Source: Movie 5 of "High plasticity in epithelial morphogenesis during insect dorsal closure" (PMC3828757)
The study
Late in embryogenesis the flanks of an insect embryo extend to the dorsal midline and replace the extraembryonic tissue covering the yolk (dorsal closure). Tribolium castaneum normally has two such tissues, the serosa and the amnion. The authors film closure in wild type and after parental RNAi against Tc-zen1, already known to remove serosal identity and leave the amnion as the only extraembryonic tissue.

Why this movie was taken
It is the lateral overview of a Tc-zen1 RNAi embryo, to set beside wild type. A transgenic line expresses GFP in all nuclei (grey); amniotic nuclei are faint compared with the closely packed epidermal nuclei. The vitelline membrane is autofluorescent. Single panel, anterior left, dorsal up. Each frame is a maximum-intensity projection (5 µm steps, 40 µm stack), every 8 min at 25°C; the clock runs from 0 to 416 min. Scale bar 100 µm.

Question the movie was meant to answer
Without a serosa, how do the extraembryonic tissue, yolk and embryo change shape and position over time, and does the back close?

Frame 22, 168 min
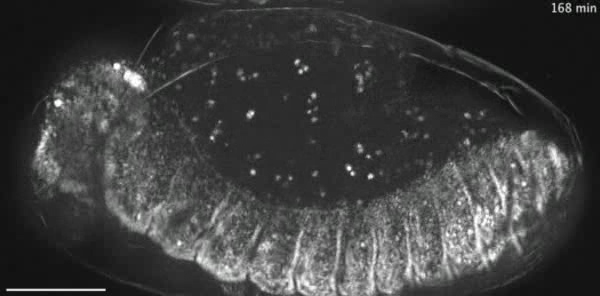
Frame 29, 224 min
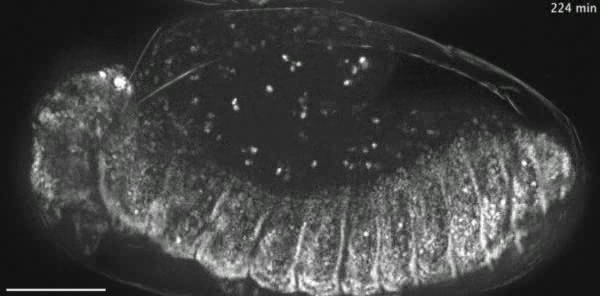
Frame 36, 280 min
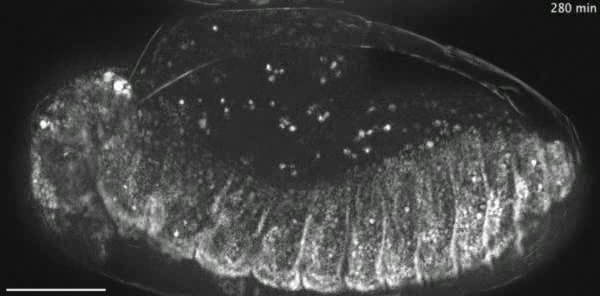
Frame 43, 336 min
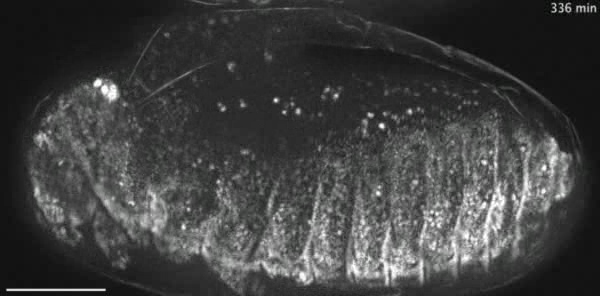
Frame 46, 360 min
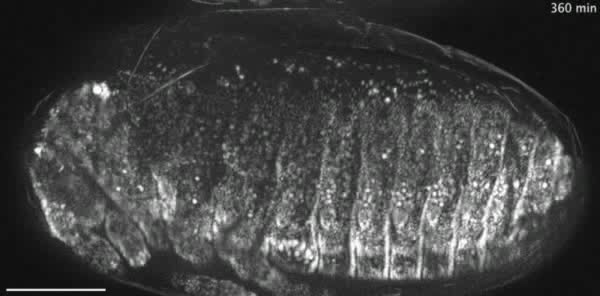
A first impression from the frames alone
Yolk divides into two opposed streams at the crease in the amniotic cover. Frames: upper yolk nuclei travel headward with the bulge's posterior face, while nuclei near the posterior margin move tailward and dorsally, most clearly from 224 to 336 min. Simple rolling would not give opposite anterior-posterior directions. Inference: the crease is either a contractile or folding boundary in the amnion that partitions the yolk, or the place where yolk pushed by the rising flank meets yolk held under the cover. The amniotic cells are too faint to choose between these.

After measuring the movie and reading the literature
Opposed movement beneath a beetle embryo's retreating cover
In a beetle embryo lacking its outer membrane, nuclei in the yolk bulge move toward the head while the rising flank and the faint nuclei beside it move toward the tail, a contrast the authors already drew for the covering tissue and skin and which also appears in a normal embryo without a crease.

In beetle embryos made without a serosa, the amnion alone covers the yolk. It forms a transverse crease that moves toward the head behind a bulge of yolk while the flanks rise to close the back. The first reader saw yolk nuclei moving in opposite directions on either side of this crease.

What cannot be tested comes first. The movie is a projection, so depth is unknown; nothing was cut and no force was measured. One RNAi embryo was seen from the side.

The opposite directions are real. From frame 29 to 44, bright nuclei in the upper yolk ahead of the crease went headward in 7 of 7 cases, and faint nuclei well behind it went tailward in 14 of 15. The membrane stays still, and rigid motion in the image plane explains at most a tenth of the track variance. The reader was right that simple turning is not enough.

Calling both sides yolk is not supported. Only two bright nuclei were tracked well behind the crease in that period; the tailward group is mainly faint, as amniotic or epidermal-edge nuclei are.

Whether the crease itself is the divide is mixed. Most bright nuclei ahead of it go headward (12 of 16, then 5 of 9), and the dividing line in the extraembryonic area moves forward with it. Yet lower yolk ahead of it was tailward in 4 of 6 cases, and the epidermis diverges from a point far in front, with tailward flank motion already present before frame 22.

The other embryos agree on direction. Dorsal RNAi tracks were headward in 29 of 29 at the front and tailward in 38 of 52 at the back; in wild type, which has no amniotic crease, 37 of 42 and 38 of 46. An amniotic crease is therefore not required, although the wild-type serosa contracts too.

The likeliest account is two familiar movements superimposed: the crease and its bulge go headward, and the rising flanks spread along the axis. The paper states both, draws a tailward arrow on posterior amnion in Fig. 2G, and marks the flank divide in Fig. 4E. One measurement sits awkwardly: faint nuclei behind the crease outran the nearest flank in 13 of 15 cases, so they are not merely carried at flank speed.

A yolk return flow beneath the bulge remains possible but weak, since only 5 of 27 bright nuclei outside the upper yolk outran the flank. No yolk-nucleus tracking was found in the source or in the passages read of two later papers. I score this low: a real movement, mostly already plotted, with its mechanism untested.

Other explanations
A. Crease as a real mechanical partition of the yolk, about 12%. For: divide near the crease in the extraembryonic area, step improves fit. Against: tailward lower yolk ahead of it, flank divide elsewhere, divergence in wild type. Decisive test, cutting at the crease or 3D tracks, cannot be run here.
B. Yolk return flow under the bulge, about 10% as an added part. For: tailward lower yolk nuclei under and ahead of the bulge (4/6). Against: few bright nuclei outrun the nearest flank by >0.2 px/frame in frames 29-44 (5 of 27 excluding upper yolk); fast ones are faint surface nuclei.
C. Rolling or tilting of the whole embryo, under 5% as sole cause: rigid in-plane fit <=10% of variance; opposite directions also in dorsal view. Out-of-plane roll was not measured.
D. Drift, splice or linking artefact, under 2%: checks.

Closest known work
Nearest: PMC3828757 (source, opened). Same: crease and yolk bulge headward, posterior amnion and flank tailward, both in Tc-zen1 RNAi. Left as new: only the motion of bright, presumed yolk nuclei, including a few tailward ones in lower yolk ahead of the crease.
PMC4786423 (opened, keyword passages): slow Tc-zen1 RNAi amnion withdrawal with ruffling and the crease; tracks the tissue edge; no opposed yolk motion in passages read.
PMC11274815 (opened, keyword passages): Tc-zen1 RNAi amnion identity over the dorsal yolk; no yolk flow in passages read.
PMC6231767 (abstract only, not opened): yolk-sac coupling in Megaselia, a different process.

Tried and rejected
Drift and rigid in-plane motion as causes. A single x-step as the whole pattern: the best step position is unstable (x 240, 390, 360, 250) although it lowers residuals. Steepest-drop crease finder unreliable, replaced by a threshold edge that fails after frame 43. Bulge edge in the dorsal movie not locatable by brightness. Wild-type vectors over the serosa in frames 50-70 are mismatches from repetitive nuclei and were ignored. My first draft leaned on three long tracks ahead of the crease as if typical; counting showed most bright nuclei ahead are headward, so that argument is now limited to the lower yolk.

